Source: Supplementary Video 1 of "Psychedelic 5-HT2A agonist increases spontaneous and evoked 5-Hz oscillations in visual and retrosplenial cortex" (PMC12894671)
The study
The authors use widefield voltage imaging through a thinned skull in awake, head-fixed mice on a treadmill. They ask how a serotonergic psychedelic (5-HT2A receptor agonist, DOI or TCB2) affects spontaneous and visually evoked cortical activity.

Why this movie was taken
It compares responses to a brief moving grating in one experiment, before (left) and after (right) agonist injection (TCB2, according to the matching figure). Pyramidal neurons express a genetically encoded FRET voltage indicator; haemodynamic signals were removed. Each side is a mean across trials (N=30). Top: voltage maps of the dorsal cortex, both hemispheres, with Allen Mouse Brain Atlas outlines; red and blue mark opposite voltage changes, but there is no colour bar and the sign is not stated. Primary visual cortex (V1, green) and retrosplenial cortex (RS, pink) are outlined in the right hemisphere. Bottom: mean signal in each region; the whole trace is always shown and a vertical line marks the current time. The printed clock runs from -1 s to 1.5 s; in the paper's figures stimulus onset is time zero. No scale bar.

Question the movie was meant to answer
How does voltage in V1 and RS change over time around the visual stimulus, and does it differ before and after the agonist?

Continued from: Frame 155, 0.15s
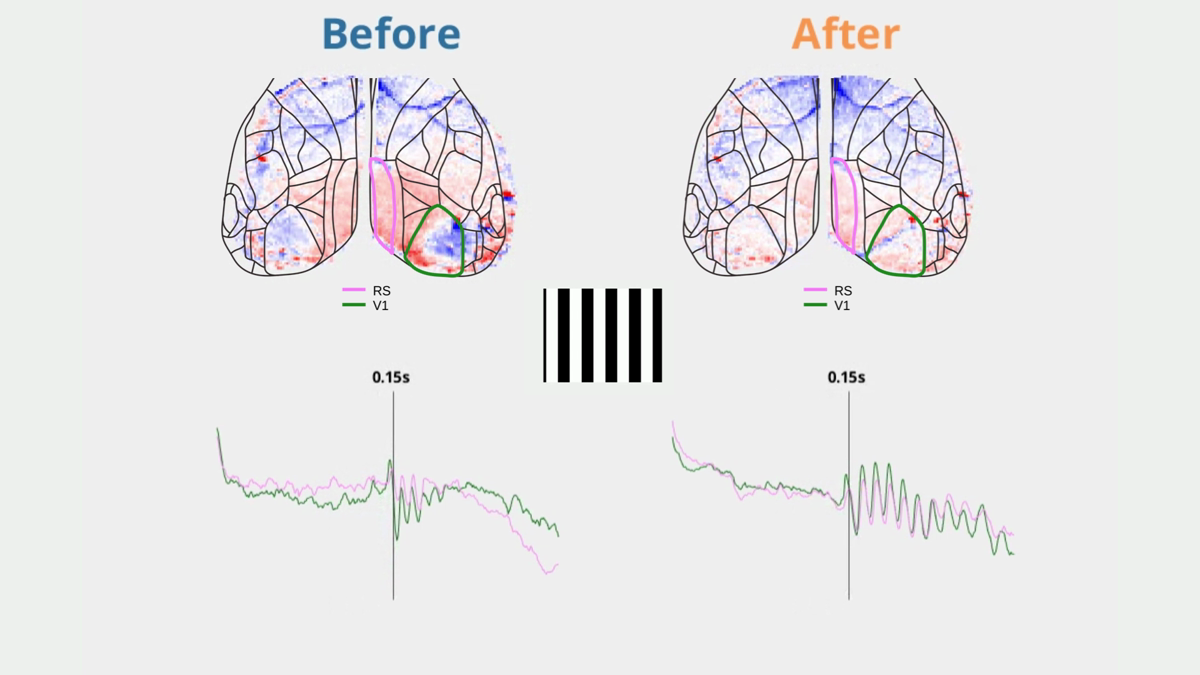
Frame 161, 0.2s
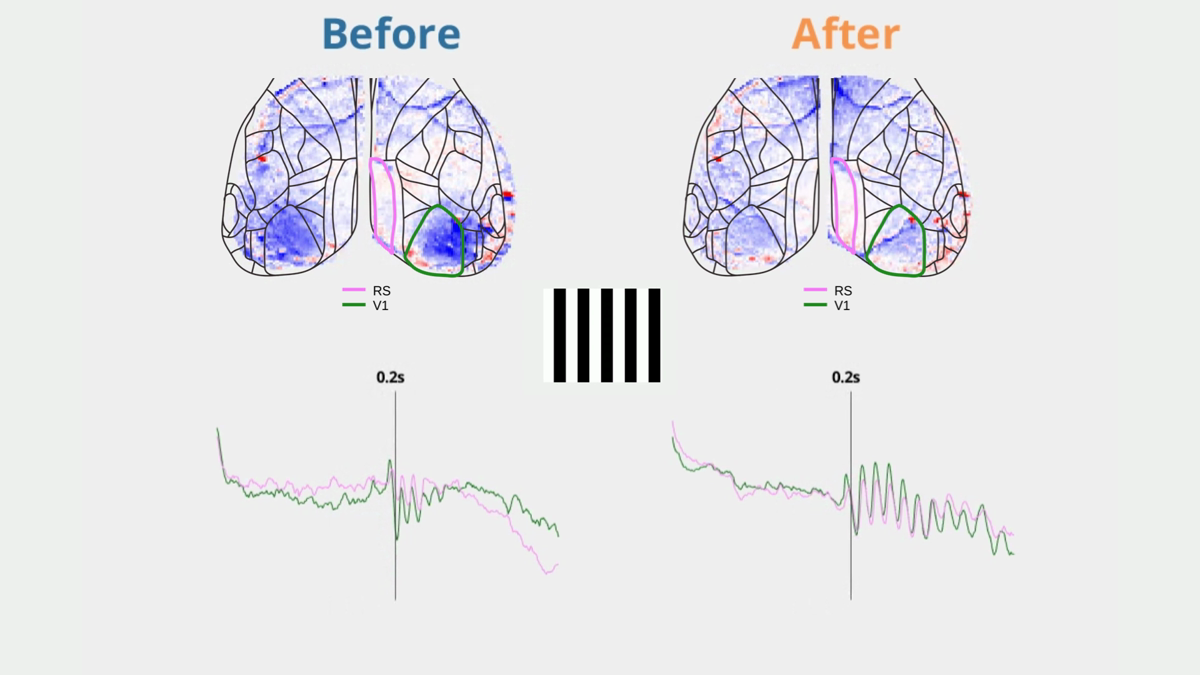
V1 before the agonist is now deep in the reversal that follows its first response. The presumed hyperpolarisation strengthens quickly until about 0.18 s, then more slowly, and spreads through most of V1, the adjoining lateral visual areas and visual cortex in the opposite hemisphere. The grating is still moving, so active inhibition or a network-wide pause in excitation is more likely than loss of the stimulus. V1's posterior strip pales with the rest, as expected if the swing is simply added to its fixed offset.

RS and the areas between it and V1 lose their deflection by 0.2 s, ending near neutral or slightly reversed. RS reaches neutral roughly 50 ms after V1, but its smaller swing stretches that figure; its crest came only about 30 ms after V1's. Either way RS follows, consistent with later, multi-step input.

After the agonist, V1 crosses into a weak reversal only at about 0.18–0.2 s, with RS fading to near neutral from a crest about 60 ms behind V1's. Its trace is still descending while the pre-drug trace is near its trough, supporting a slower first cycle; the paler map does not mean a weaker final swing.

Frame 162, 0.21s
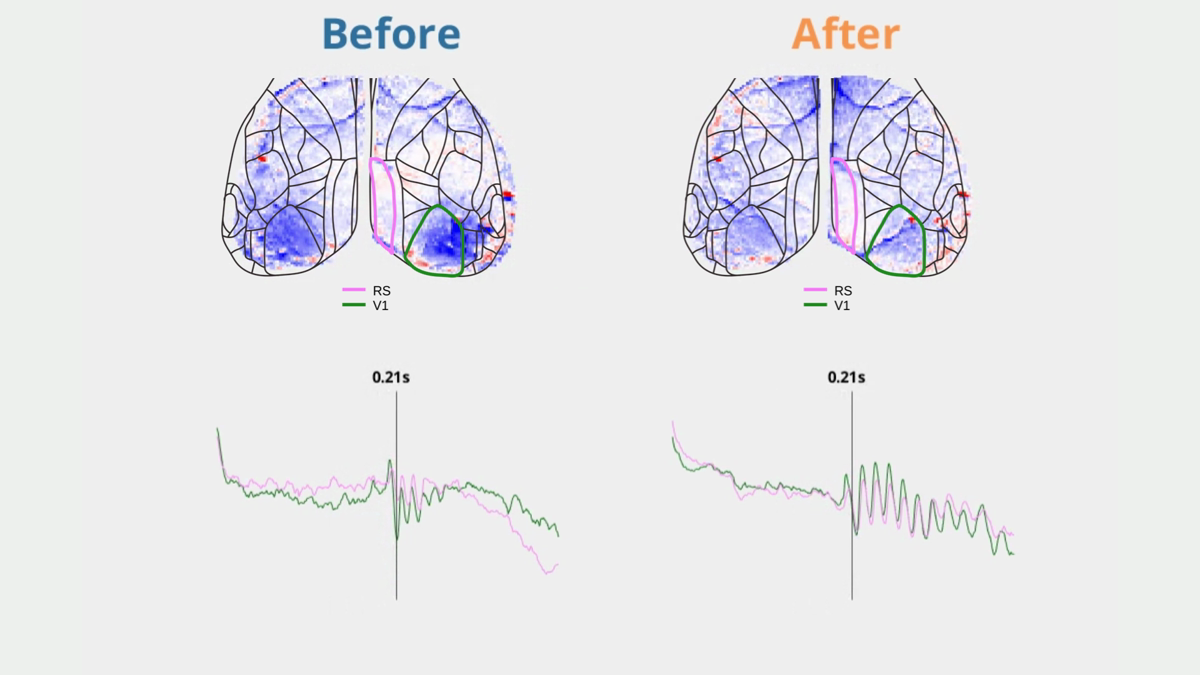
The grating marker disappears, so the stimulus lasts about 0.2 s, but the cortex should not register its end yet. Retinal and thalamic delays mean that activity at 0.21 s still reflects vision from several tens of milliseconds earlier. The reversal in V1 therefore began well before any offset signal could arrive, supporting intrinsic or network inhibition over loss of the stimulus.

Before the agonist, V1 holds its presumed hyperpolarisation with little change, and its trace is at or near its trough. After it, V1 and visual cortex in the opposite hemisphere deepen slightly, continuing their later descent. RS stays near neutral in both conditions.

Almost all the remaining cycles in the traces lie beyond this point. A moving grating cannot be pacing them directly, so recurrent cortical or thalamocortical circuits probably sustain them, perhaps with an early contribution from an offset response. The longer train after the agonist thus looks like prolonged reverberation, not a stronger first response.

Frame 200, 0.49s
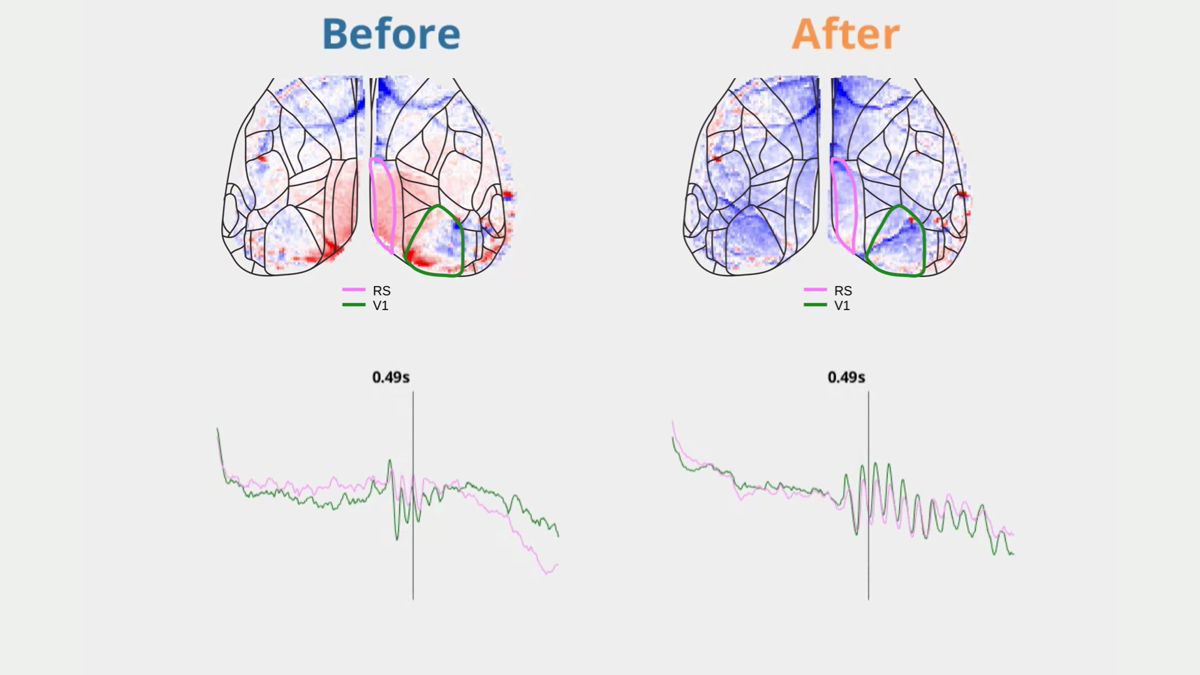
V1 and RS are now oscillating without the grating, which ended near 0.21 s. Before the agonist, the presumed hyperpolarisation in V1 lifts by 0.3 s, returns by 0.39 s and lifts again by 0.49 s, a period of about 0.19 s, or roughly 5 cycles per second. The depolarised phases look strongest in RS and neighbouring areas, while central V1 recovers only partly, an appearance its fixed opposite offset exaggerates.

After the agonist, V1's trough deepens and spreads through posterior cortex by 0.25-0.3 s; V1 then flips to depolarisation by 0.35 s and returns to hyperpolarisation by 0.49 s. This cycle is slower, near 4 per second, so the conditions are now nearly in antiphase. Its second V1 peak exceeds its first in the trace, so the response is reinforced rather than simply decaying.

RS reverses slightly after V1 in both directions, by some 10-20 ms before the agonist and 20-30 ms after it, supporting relayed input or a wave. Similar 3-7 Hz rhythms follow gratings in mouse V1 and are thought to need thalamocortical interactions (PMC12616578); rebound bursting in thalamus could pace this one, with 5-HT2A signalling probably boosting cortical feedback.

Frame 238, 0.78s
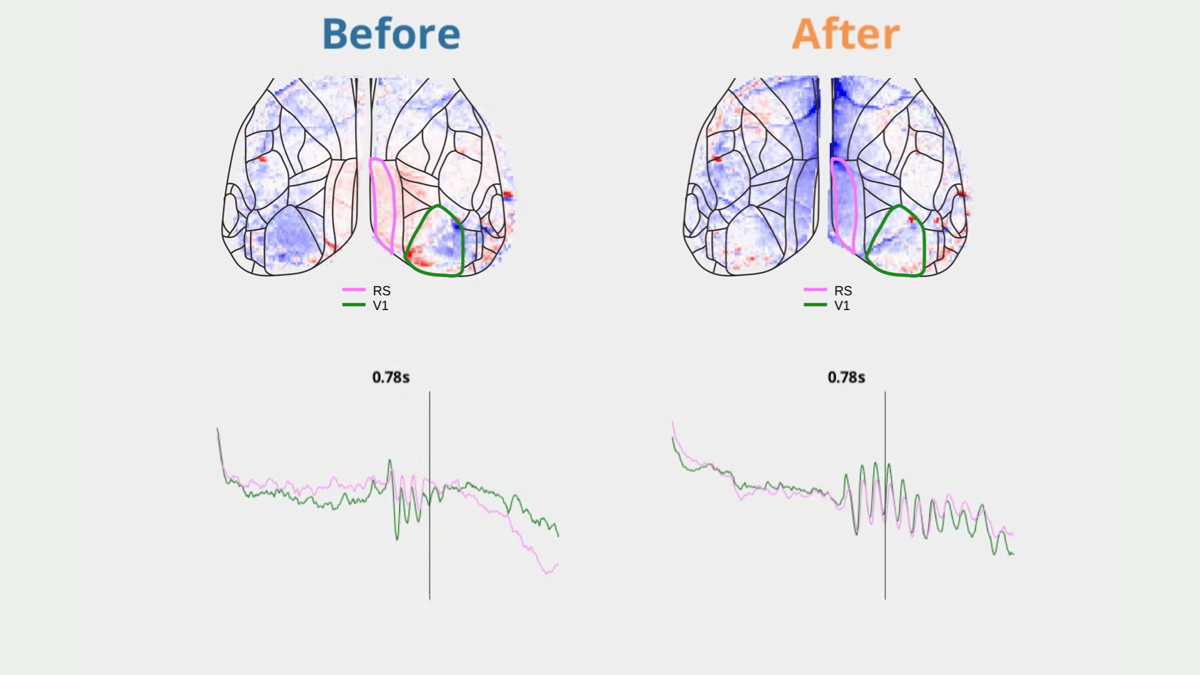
V1's rhythm now persists at nearly full strength after the agonist while it dies down in the pre-drug average. Before the agonist, V1 and its counterpart in the opposite hemisphere hyperpolarise (presumed sign) strongly near 0.59 s, recover partly by 0.68 s, then show only a weaker trough by 0.73-0.78 s. After it, V1 depolarises strongly by 0.59-0.63 s and reverses by 0.73 s, about 0.24 s after its last trough. This supports a slower cycle, and the third peak in its trace is about as high as the second.

After the agonist, RS is deepest at 0.54 and 0.77 s as V1 is already fading, a lag of roughly 25-30 ms. At 0.68 s anterior and central V1 have reversed while posterior and medial visual cortex remain depolarised, so the phase sweeps from anterolateral V1 toward its posterior and medial parts and then RS, fitting relay or a travelling wave. The opposite hemisphere keeps a similar order, which argues against a local vessel artefact.

Enhanced recurrent or thalamocortical excitation could sustain these cycles. However, the average pools trials with and without oscillations, so more oscillating trials, or more consistent phase across them, would also enlarge it without larger oscillations in each trial.

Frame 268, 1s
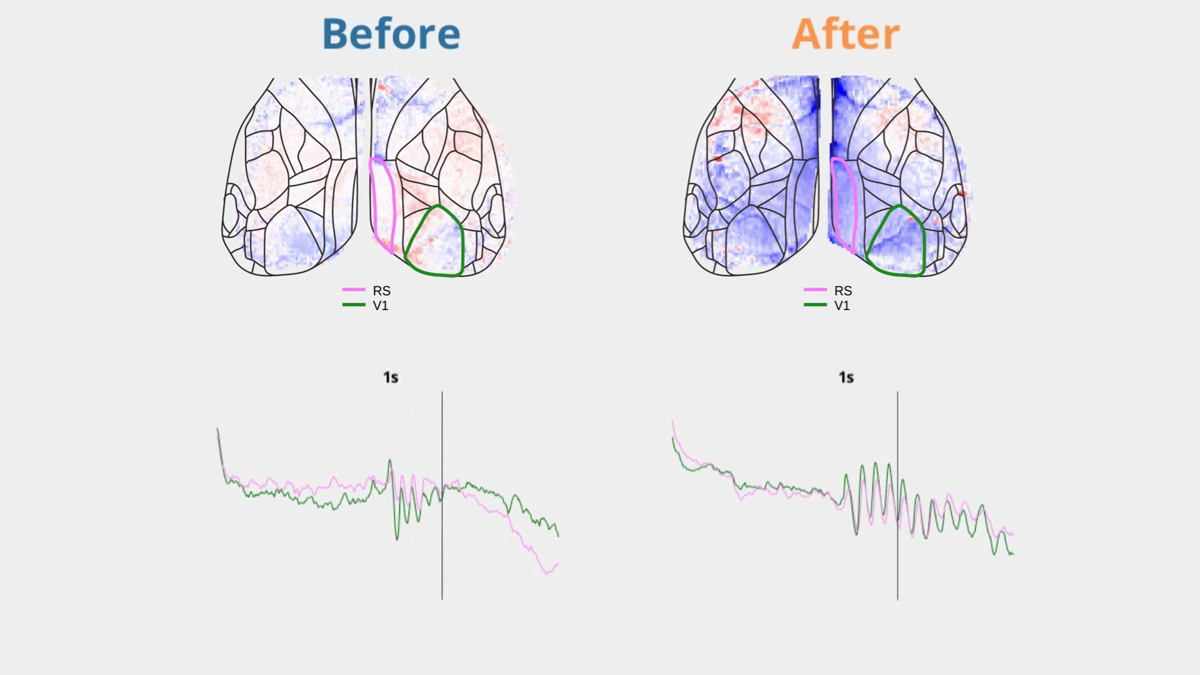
V1 completes another full cycle after the agonist, about 0.65 s after the grating ended. V1 and visual cortex in the opposite hemisphere turn to depolarisation (presumed sign) by 0.81 s, while much of RS is still weakly hyperpolarised. RS joins by 0.85 s, and most of posterior cortex is hyperpolarised by 0.96-1 s. The previous peak was near 0.6 s, so the period stays close to 0.24 s. The fourth V1 peak in the trace has barely shrunk, which suggests regenerative recurrent or thalamocortical feedback rather than a passively decaying echo.

The reversal again starts in central and anterior V1 at 0.89 s, while posterior V1 and RS stay depolarised until about 0.93 s. Repeating this order strengthens the case for a stable phase gradient, through relay or a travelling wave, although it cannot identify the pacemaker. The frontal midline now rises and falls weakly in the same rhythm, about 30 ms behind V1, so its signal is not only residue; anterior cingulate or secondary motor cortex probably joins.

Before the agonist, V1 and its counterpart make one more faint swing together, cresting near 0.86 s and dipping near 0.96 s. The circuit has either almost stopped oscillating or lost its timing across trials; the average cannot say which.

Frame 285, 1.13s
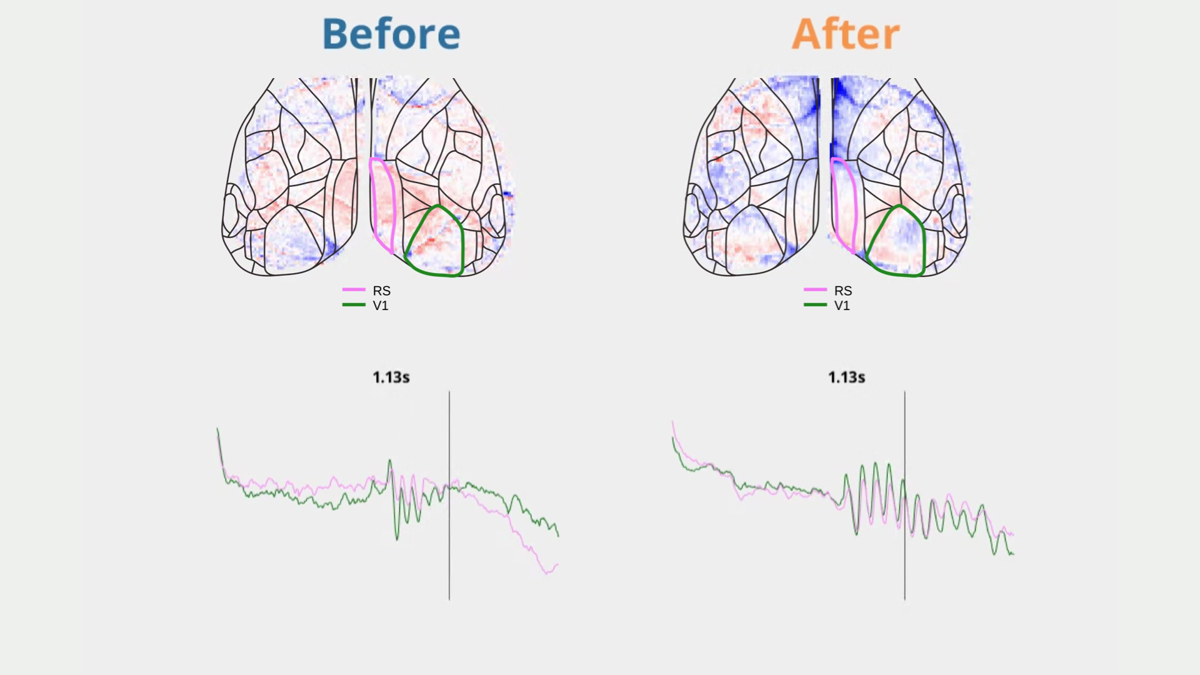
V1 completes a fifth depolarised phase after the agonist, but this one is weaker. V1 and its counterpart in the opposite hemisphere turn to depolarisation (presumed sign) by 1.05 s, peak near 1.08 s and are reversing by 1.13 s. The period therefore holds near 0.24 s while the upswing shrinks by about a quarter: the V1 deflection is modest, and its trace peak is lower than the fourth. The loop may be losing strength, through adaptation or accumulating inhibition, or trials may be drifting out of phase. A falling baseline also lowers the peak.

The phase order survives. RS is still hyperpolarised as V1 turns at 1.05 s, and near neutral to faintly depolarised as central V1 reverses, with posterior visual cortex again lagging. Timing is thus preserved better than amplitude.

Before the agonist, V1 and its counterpart rise together from about 0.96 to 1.05 s, the interval expected of one last weak cycle. RS and neighbouring areas also shift slowly toward depolarisation, and a vessel-like streak stands out in V1, so slow drift or haemodynamic residue is mixed with whatever rhythm remains.

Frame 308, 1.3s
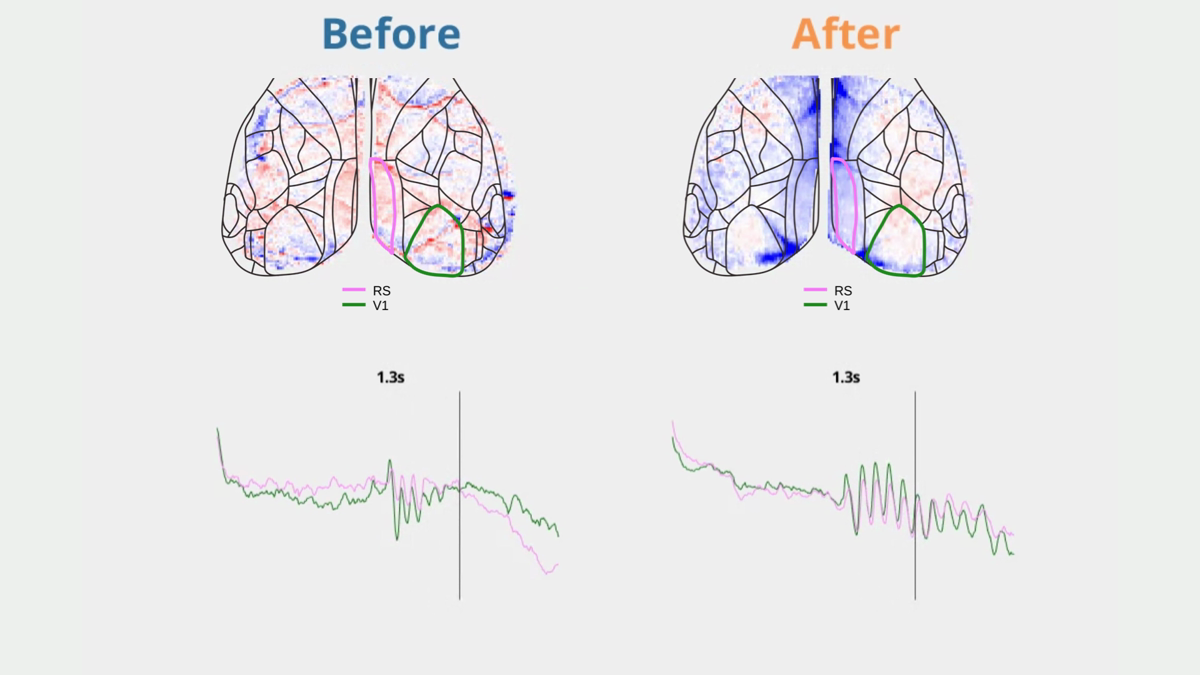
V1 passes through another full trough after the agonist, nearly 1.1 s after the grating ended. The presumed hyperpolarisation spreads from central V1 at 1.16 s across V1, its counterpart in the opposite hemisphere and much of posterior cortex. It is deepest around 1.22-1.24 s, then V1 returns to neutral or faint depolarisation by 1.3 s. The last trough was near 1 s, so the period still holds at about 0.24 s.

RS deepens only at 1.22-1.24 s and remains hyperpolarised as V1 recovers, keeping its place behind V1. The trough is still strong although the rebound is pale. This fits a sinking baseline as part of the shrinking peaks, so fading of the loop alone need not explain them. The posterior medial edge stays strongly deflected while V1 recovers, suggesting vessel-related residue contributes to that shift.

Before the agonist, V1 and RS show no cycle. A frontal midline deflection appears near 1.24 s and fades, more like pulsation or movement than a visual rhythm.

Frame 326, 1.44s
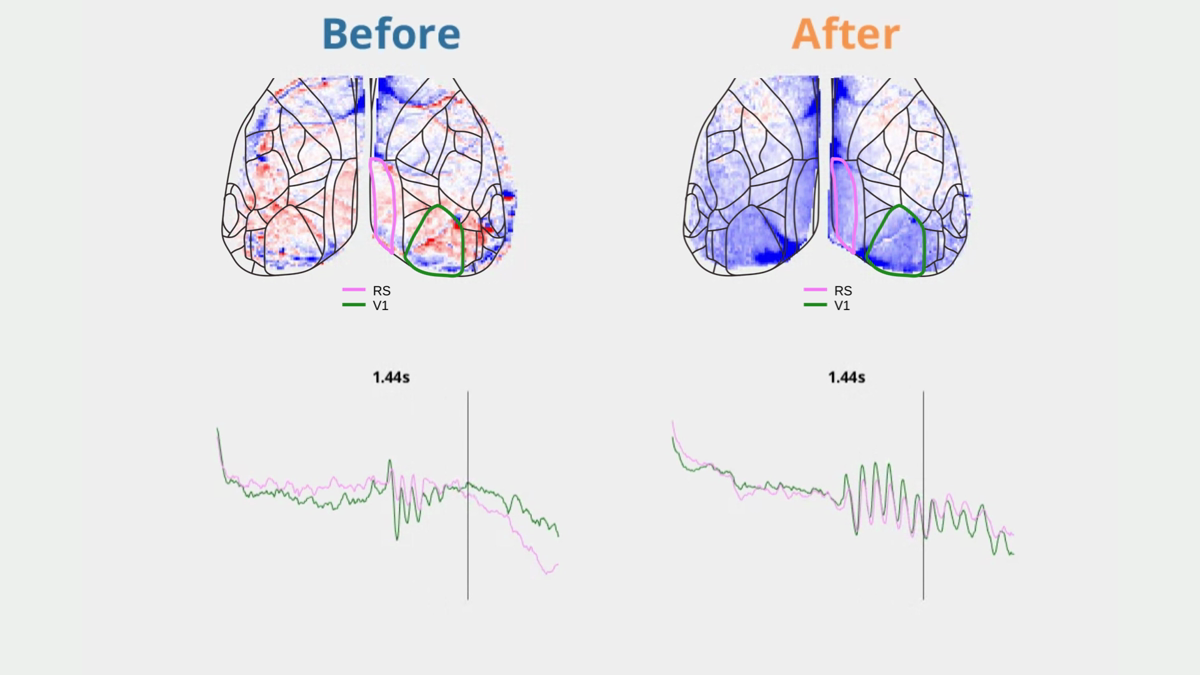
V1 passes through a weaker sixth depolarised phase after the agonist, about 1.2 s after the grating ended. V1 is near neutral to faintly depolarised (presumed sign) at 1.32-1.35 s, then falls into a strong trough by 1.44 s, which spreads to its counterpart in the opposite hemisphere and RS. The previous peak was near 1.07 s, so the period is still about 0.25 s even as the depolarised phase weakens. This fits a loop whose timing is set by recovery from inhibition or by thalamic rebound, though the sinking baseline still exaggerates the troughs.

The reversal begins in lateral and central V1 at 1.37 s, while medial V1 stays faintly depolarised. RS is near neutral then and clearly hyperpolarised only by 1.41-1.44 s. The phase gradient thus keeps its lateral-to-medial component, consistent with relay or a travelling wave.

Before the agonist, V1 does not cycle. Its patchy deflection strengthens, and it is nearly the mirror image of the pre-stimulus patches with the signs reversed: the same local offset has drifted slowly through zero, which looks like signal drift or haemodynamic residue rather than visual activity. The agonist trace shows further swings ahead, so the rhythm has not ended.

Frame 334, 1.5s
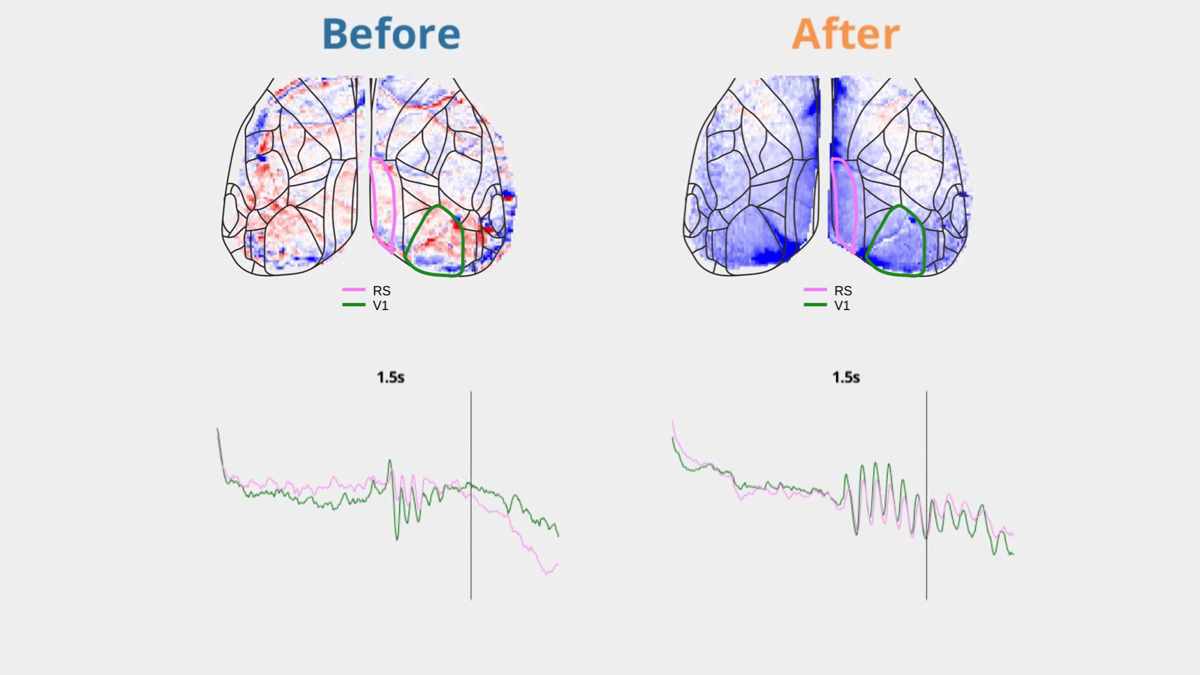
V1 holds its trough after the agonist to about 1.47 s, then barely begins to recover as the movie ends, nearly 1.3 s after the grating. V1 and its counterpart in the opposite hemisphere pale slightly between 1.49 and 1.5 s, while RS stays deflected in the presumed hyperpolarised direction, as expected from its lag.

The traces continue past this point, with several smaller V1 swings after the agonist. Both conditions sink late, RS most steeply before the agonist, so the falling baseline is probably slow drift or haemodynamic residue rather than part of the drug-prolonged rhythm. Before the agonist, V1 keeps its patchy deflection without cycling.

In this experiment, then, the first visual response is not clearly enlarged, but a brief, faster ringing becomes a slower, prolonged oscillation shared by V1 and RS. 5-HT2A signalling probably strengthens recurrent or thalamocortical feedback after visual input. Tighter phase-locking, or more oscillating trials in the average, remains possible. The lack of a vehicle comparison here leaves room for time, arousal or growing familiarity with the grating, which can itself induce 5-Hz oscillations in mouse V1 (PMC8018737).

